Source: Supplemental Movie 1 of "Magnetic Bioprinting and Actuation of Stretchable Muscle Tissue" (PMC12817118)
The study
The authors load muscle precursor cells with iron oxide nanoparticles and use magnetic forces to handle them without a scaffold, aiming at muscle tissue that can be held and stretched between two magnetic needles.

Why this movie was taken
It documents the patterning step. A round well (inner diameter 16 mm) with a flat glass coverslip bottom, coated against cell adhesion, sits on a glass slide carrying six identical wrench-shaped nickel-iron micropatterns, each with a central bar and two forked ends. The standard protocol uses 500 µL of suspension with 2.6 million labelled cells per well, between two strong permanent magnets. The cells are probably C2C12 mouse myoblasts, but neither caption nor label says so. The whole well is seen in one panel, apparently from above, with no fluorescent marker; colours are not reporters. The printed clock runs from 0.0 to 139.6 s, about 0.4 s per frame. Scale bar 2 mm. The exact moments of cell addition and magnet placement are not stated.

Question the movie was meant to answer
How does the distribution of the labelled cells in the well change over time, if at all, relative to the patterns?

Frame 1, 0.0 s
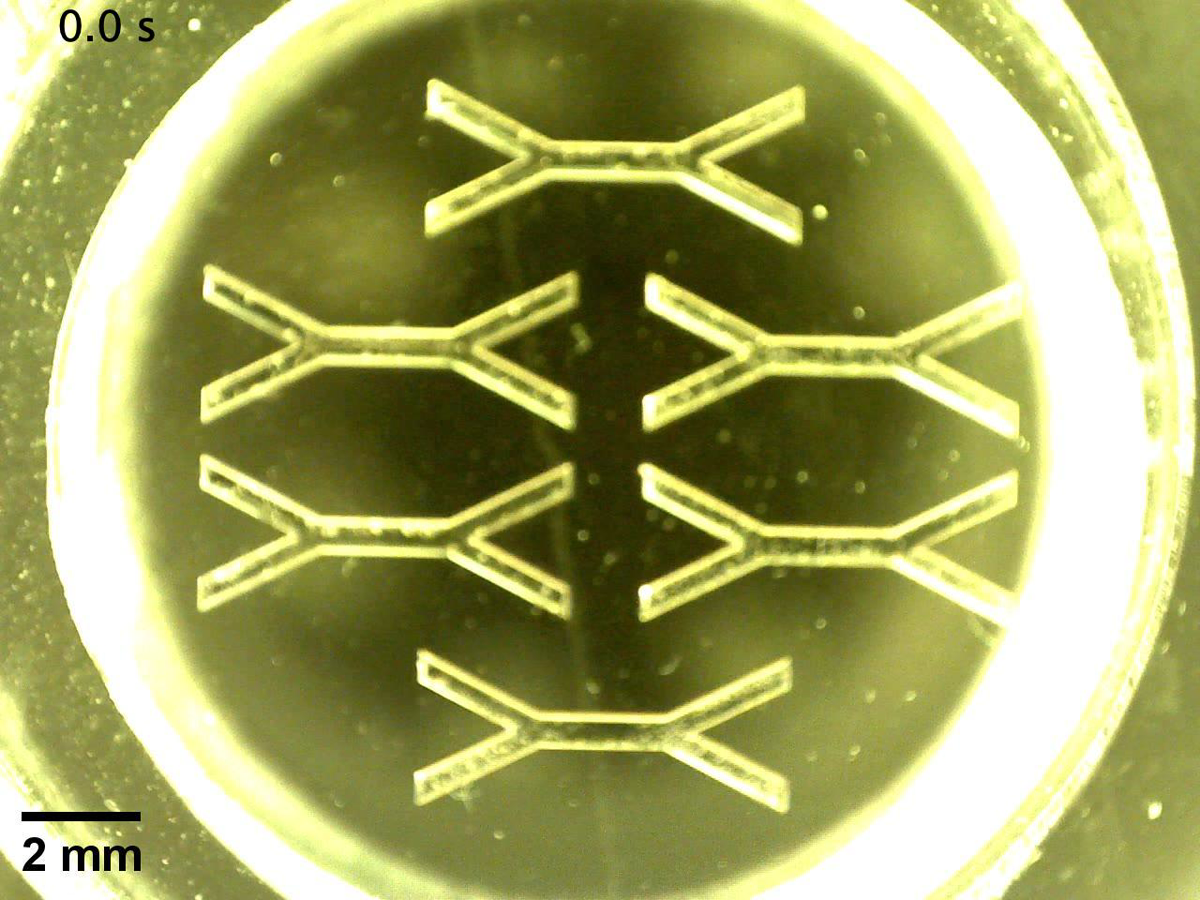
The system is a suspension of muscle precursor cells, probably myoblasts, made magnetic by their iron oxide cargo. Cells usually take such particles up by endocytosis and hold them in endosomes and lysosomes, so a field gradient pulls on the whole cell from inside, against viscous drag. Between the permanent magnets, the nickel-iron wrenches under the coverslip should become magnetised and concentrate the field, steepest at edges and tips, drawing cells down and sideways. The anti-adhesive coating denies integrins a foothold, so gathered cells should stay free to bind one another, through cadherins in other myoblast cultures, before any fusion into myotubes. The forked ends probably become the tissue's anchorage for stretching.

The movie tests whether magnetic capture outpaces settling. The standard volume would stand about 2.5 mm deep, and unlabelled cells falling at several micrometres per second would need minutes to reach the bottom.

At 0.0 s the dense suspension seems not to have been added: at about 5 million iron-loaded cells per millilitre it should cloud the well, yet all six wrenches show crisp outlines and mottled interiors through clear fluid or air. The scattered specks cannot be identified as cells, and none of the patterns carries a recognisable cell layer.

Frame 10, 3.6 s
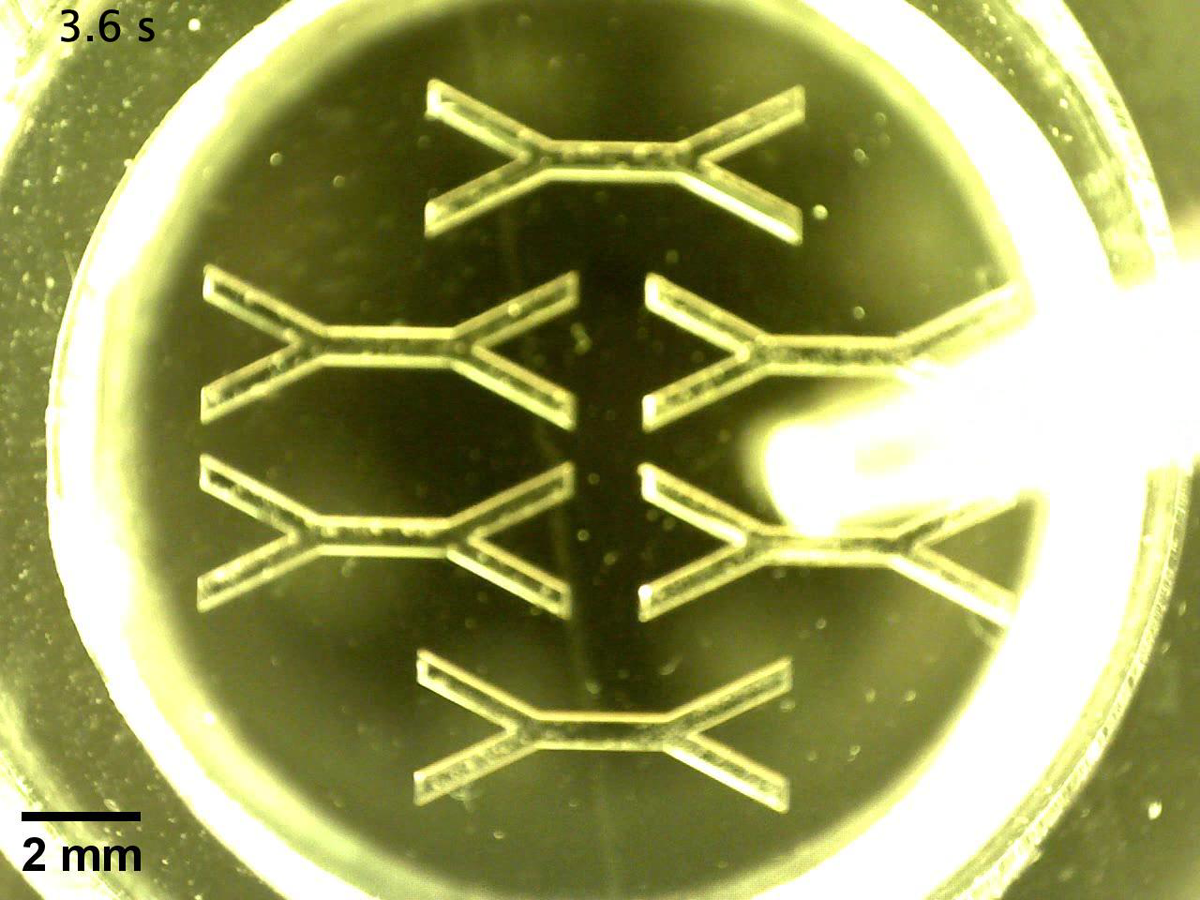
The labelled cells still seem to be outside the well, probably held as rounded single cells in the blurred, tapered object that first reaches the well's edge at about 2.8 s. Its shape suits a pipette tip, and by 3.6 s it reaches between the two wrenches on one side, hovering well above the coverslip. No cloud of cells has left it yet, and its glare hides any small release beneath.

Elsewhere the wrenches stay crisp and bare, and the scattered specks hold their positions, unlike cells drifting in a field gradient. They are more likely debris or flaws fixed to the glass, which supports the earlier reading that the well started without its dense suspension.

If cells are about to be dispensed, this entry point matters: the pipette's flow, at millimetres per second or more, would probably set their first distribution. Magnetic capture could then reshape it only as that flow dies down.

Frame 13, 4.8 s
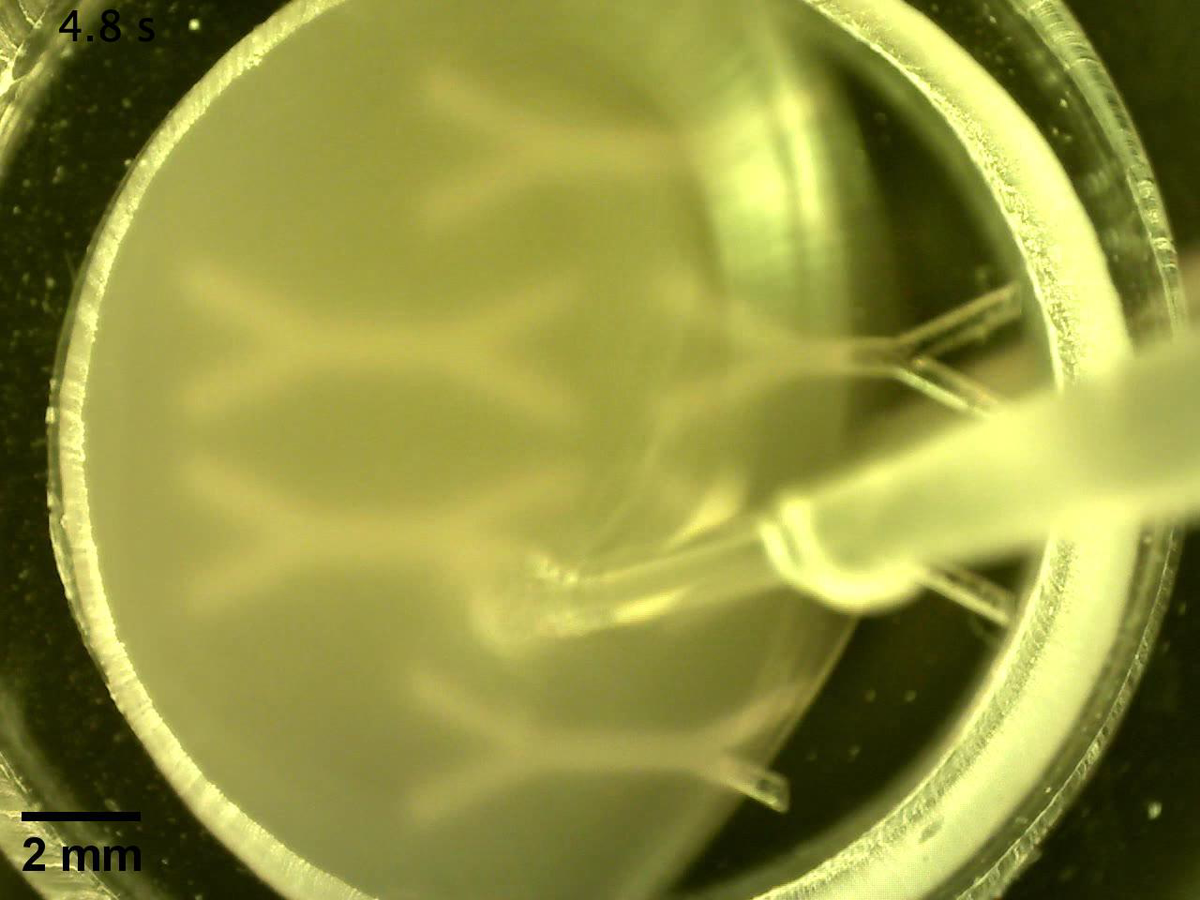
The cells now enter as a dense suspension, and pipette flow and wetting, not magnetism, set their first distribution. By 4.0 s, a turbid pool has spread from the tip toward the far wall. It then sweeps back at several millimetres per second or more, and by 4.8 s only a crescent on the pipette's side stays uncovered. Its sharp, glistening front is a liquid edge advancing over bare coverslip, so the well began with air rather than clear fluid.

The cloudiness fits millions of rounded, iron-loaded cells scattering light. The cloud looks nearly even between the wrenches, with no cleared zones, so bulk capture has not shown itself. Submerged wrenches do appear as pale, blurred shapes, but they look so almost on contact; this is probably metal reflecting through turbid fluid, and the camera's changing exposure prevents comparing brightness. Early capture of cells closest to the metal cannot be excluded.

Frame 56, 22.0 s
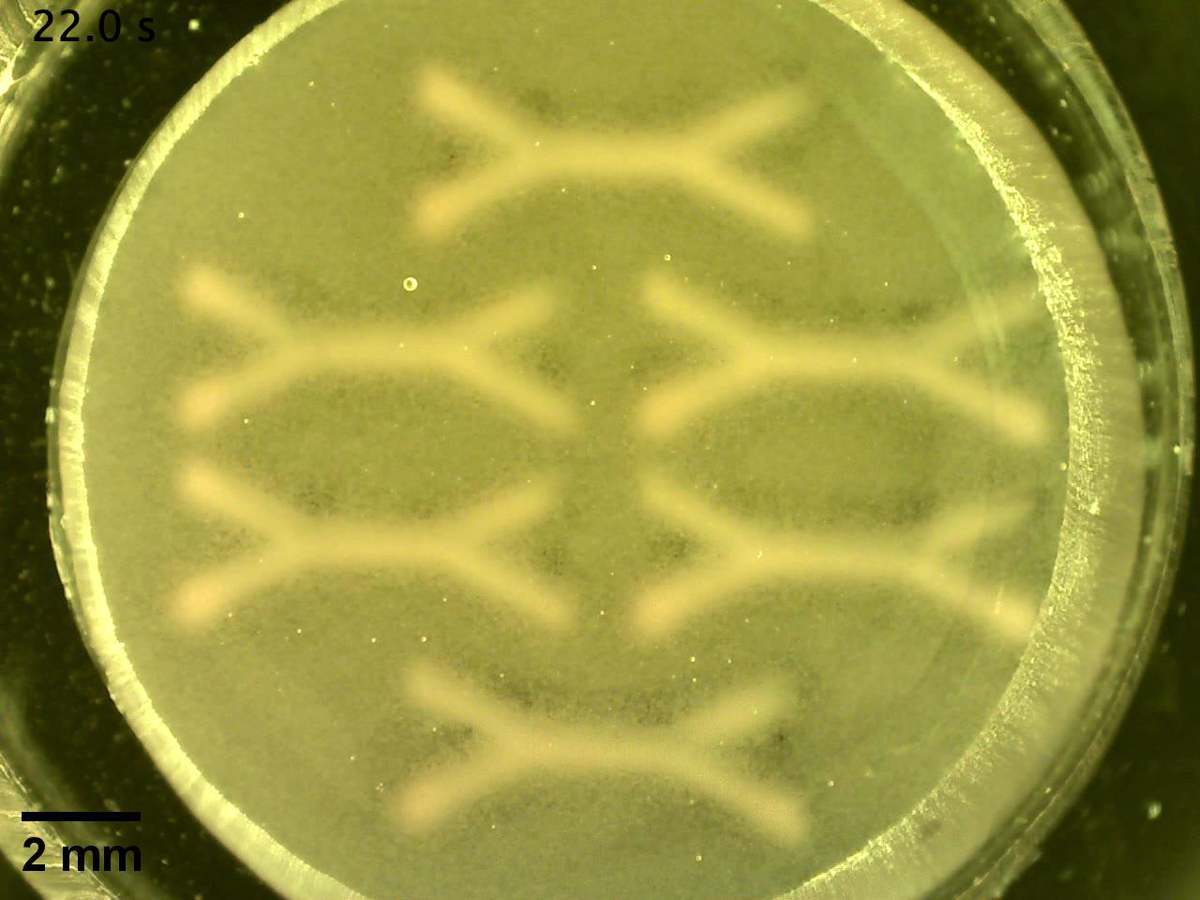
The labelled cells are now starting to gather on the magnetised wrenches, and magnetic capture is outpacing settling. By 7.6 s the pipette has gone and suspension covers the whole well, with the wrenches still faint. They then gain contrast gradually while the fluid between them changes little in brightness, so a changing exposure is an unlikely cause. Several fork ends become especially bright, as expected where magnetic poles should concentrate the field.

From about 13 to 16 s, dark, mottled patches open in the crooks of the forks and beside some bars. They are probably zones thinned of cells pulled onto the nearby metal. The patches are only some 10-20% dimmer than the cloud, and the bands between them have hardly darkened by 22.0 s, so clearance has just begun. Reaching roughly half a millimetre from the metal in about 10 s implies speeds of tens of micrometres per second, well above unlabelled settling. Against drag this needs only a few piconewtons per cell; in stem cells holding about 3 pg of iron, a magnetised tip was calculated to exert about 200 pN [PMC5596024].

The wrenches remain smooth and blurred, unlike bare metal, which suggests a growing cell layer, though scattering in the overlying suspension contributes.

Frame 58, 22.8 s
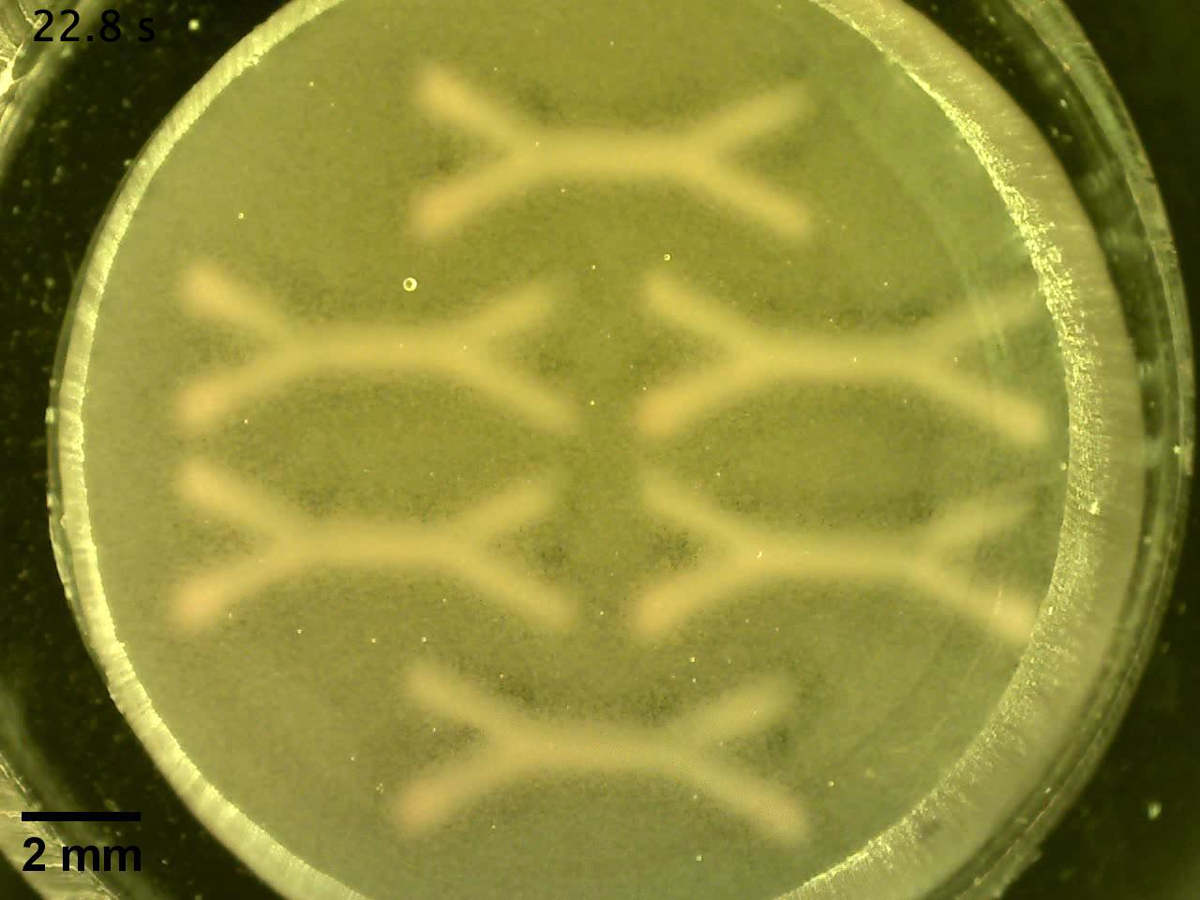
The labelled cells show no resolvable redistribution over these 0.8 s, which fits capture by steady drift. Cells moving at the tens of micrometres per second estimated earlier would travel only about 10 to 40 µm, one or two pixels here and much less than the width of a bar. The magnetic pull is balanced almost instantly by viscous drag, so the accumulation should build up gradually, without sudden jumps.

The cell-covered wrenches and the cloud between them dim together by 22.8 s, so this is probably a camera or lighting adjustment, not a loss of suspended cells. The mottled patches stay in the fork crooks and beside the bars despite that dimming. Their persistence supports local depletion next to the metal, though such a short interval cannot show whether they are still growing. The cloud farther from the patterns remains, so many cells are probably still suspended and uncaptured.

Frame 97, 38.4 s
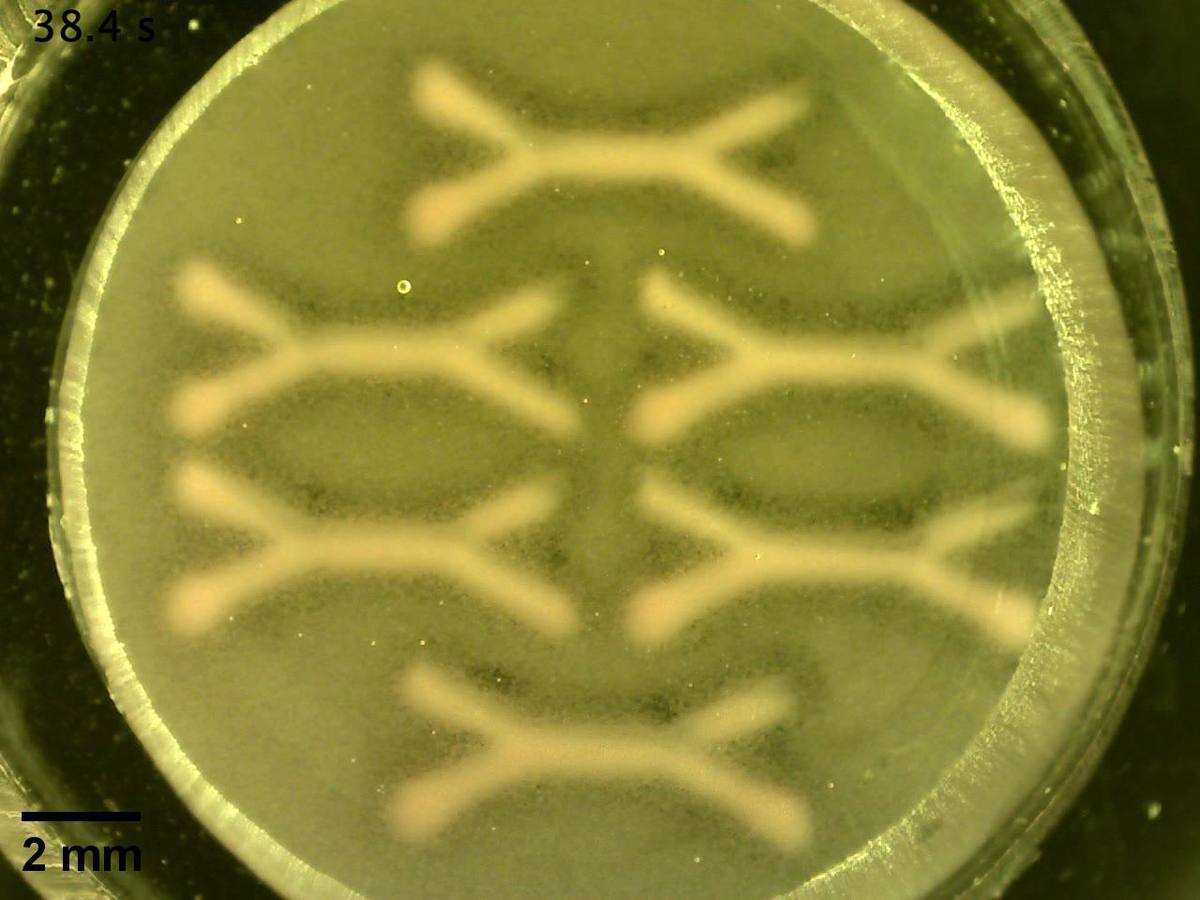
Magnetic capture is now draining cells from around every wrench, and the local patches in the fork crooks have become continuous depletion zones. Dark halos, roughly 0.6-0.8 mm wide along the bars, follow the outlines of bars and arms, while the undisturbed cloud is left in lens-shaped islands between the stacked wrenches and in the regions nearer the wall. Gravity alone would not clear the suspension in the shape of the metal, and the contrast between halo and island within one frame rules out exposure as the main cause. The islands probably mark where opposing pulls partly cancel or the gradient is weak, so cells there are collected last.

The drainage is far from complete. The halos are still nearly nine-tenths as bright as the islands and grainy, so many cells probably remain suspended over them, although a dense, scattering cloud can lose cells before it dims.

The wrenches brighten and several fork ends swell outward, which suggests cells piling up at the magnetic poles, although thinner suspension overhead also makes them clearer. One fork arm on each wrench stays slimmer, perhaps because the applied field or the lighting is tilted.

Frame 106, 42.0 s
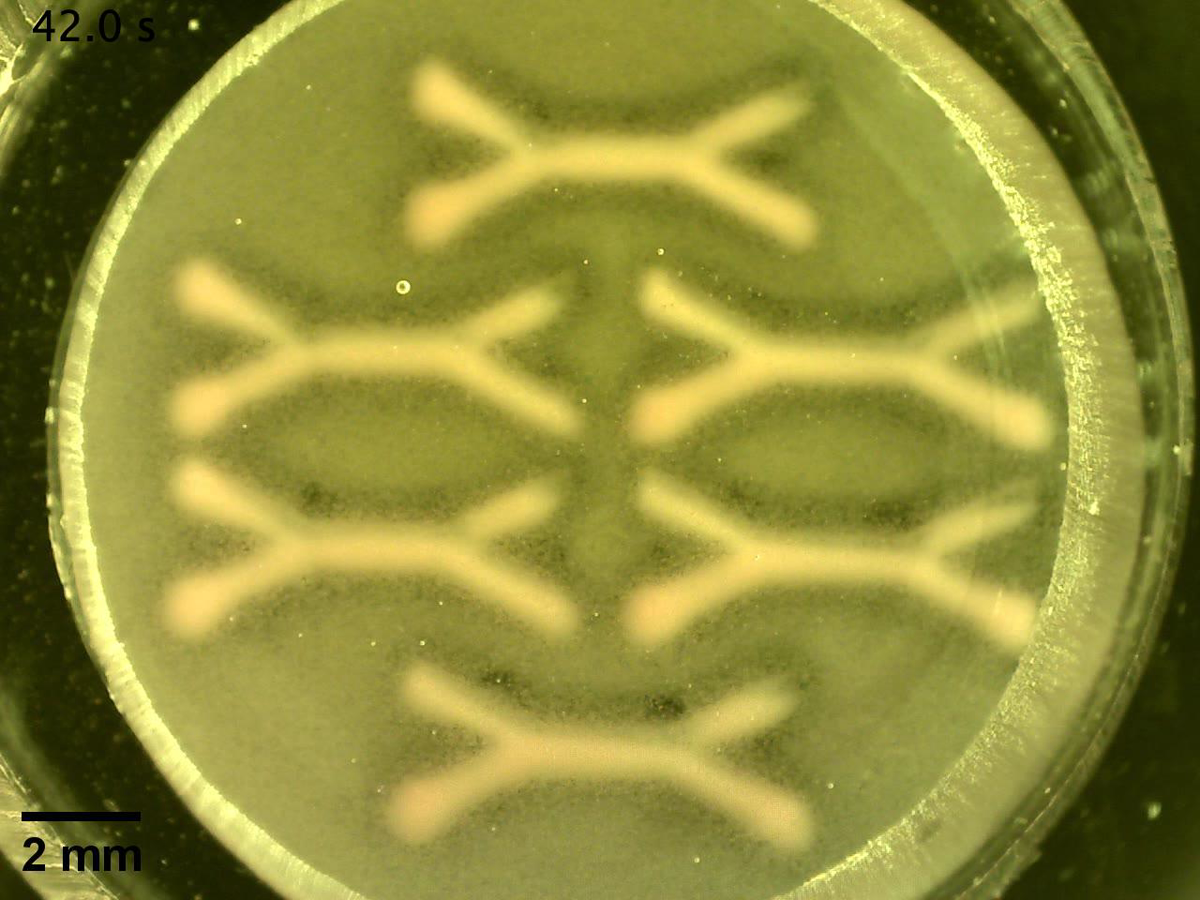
Capture continues, but the depletion zones change little over these 3.6 s. The halos keep nearly the same outline and darken only slightly, from about 87% to 84% of the islands' brightness, while the lens-shaped islands of suspended cells persist between the stacked wrenches. The zones therefore seem to have found their reach, probably set by the steep fall of the gradient with distance, while many cells within that reach, perhaps those higher in the fluid, are still to be collected.

The clearest local features are small dark patches beside the lower wrenches, notably next to the bar and one fork arm of the bottom wrench. They are probably spots emptied ahead of their surroundings, exposing the dark background. Dark clumps of iron-rich cells could look similar, although the cells massed on the wrenches appear bright. Their patchiness suggests that clearance is uneven, perhaps because of weak fluid flow or cells leaving in small clusters.

The wrenches, cloud and well wall brighten together early on, so this is probably exposure and does not show that more cells have landed on the metal.

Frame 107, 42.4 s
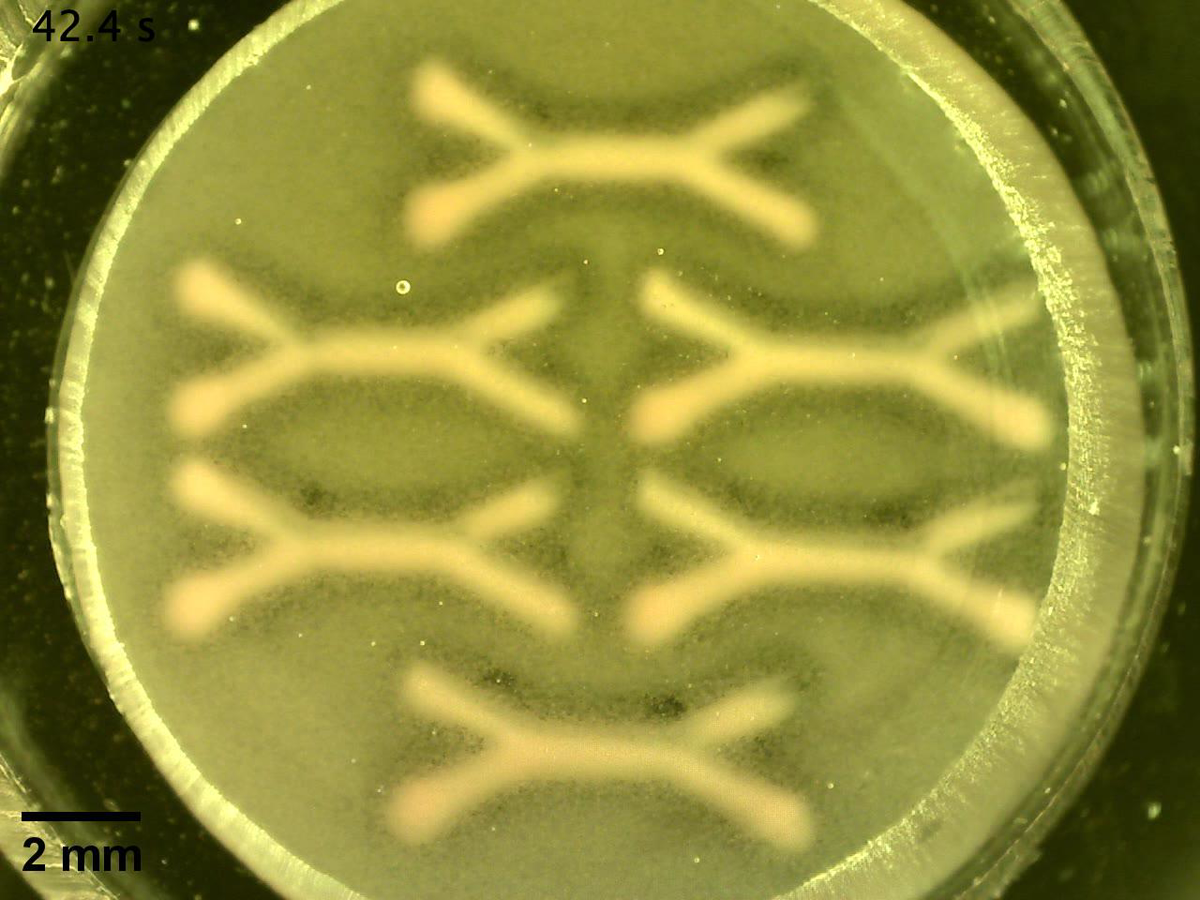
The labelled cells do not visibly redistribute over these 0.4 s. The depletion halos, the islands of suspended cells between the stacked wrenches and the dark patches beside the lower wrenches all keep their outlines. At the tens of micrometres per second estimated earlier, a cell would move only about 4 to 20 µm, a pixel at most, so capture can continue unseen. The slight shift in tone spans cloud and wrenches alike and is probably a camera adjustment, not newly landed cells.

The stillness does show that the pipette's millimetre-per-second stirring has died away, since such flow would have displaced the mottled patches by several tenths of a millimetre. Remaining cells can therefore follow the local magnetic pull, with drag setting their pace. Slower currents, which might explain the uneven clearing, cannot be excluded over so short an interval.

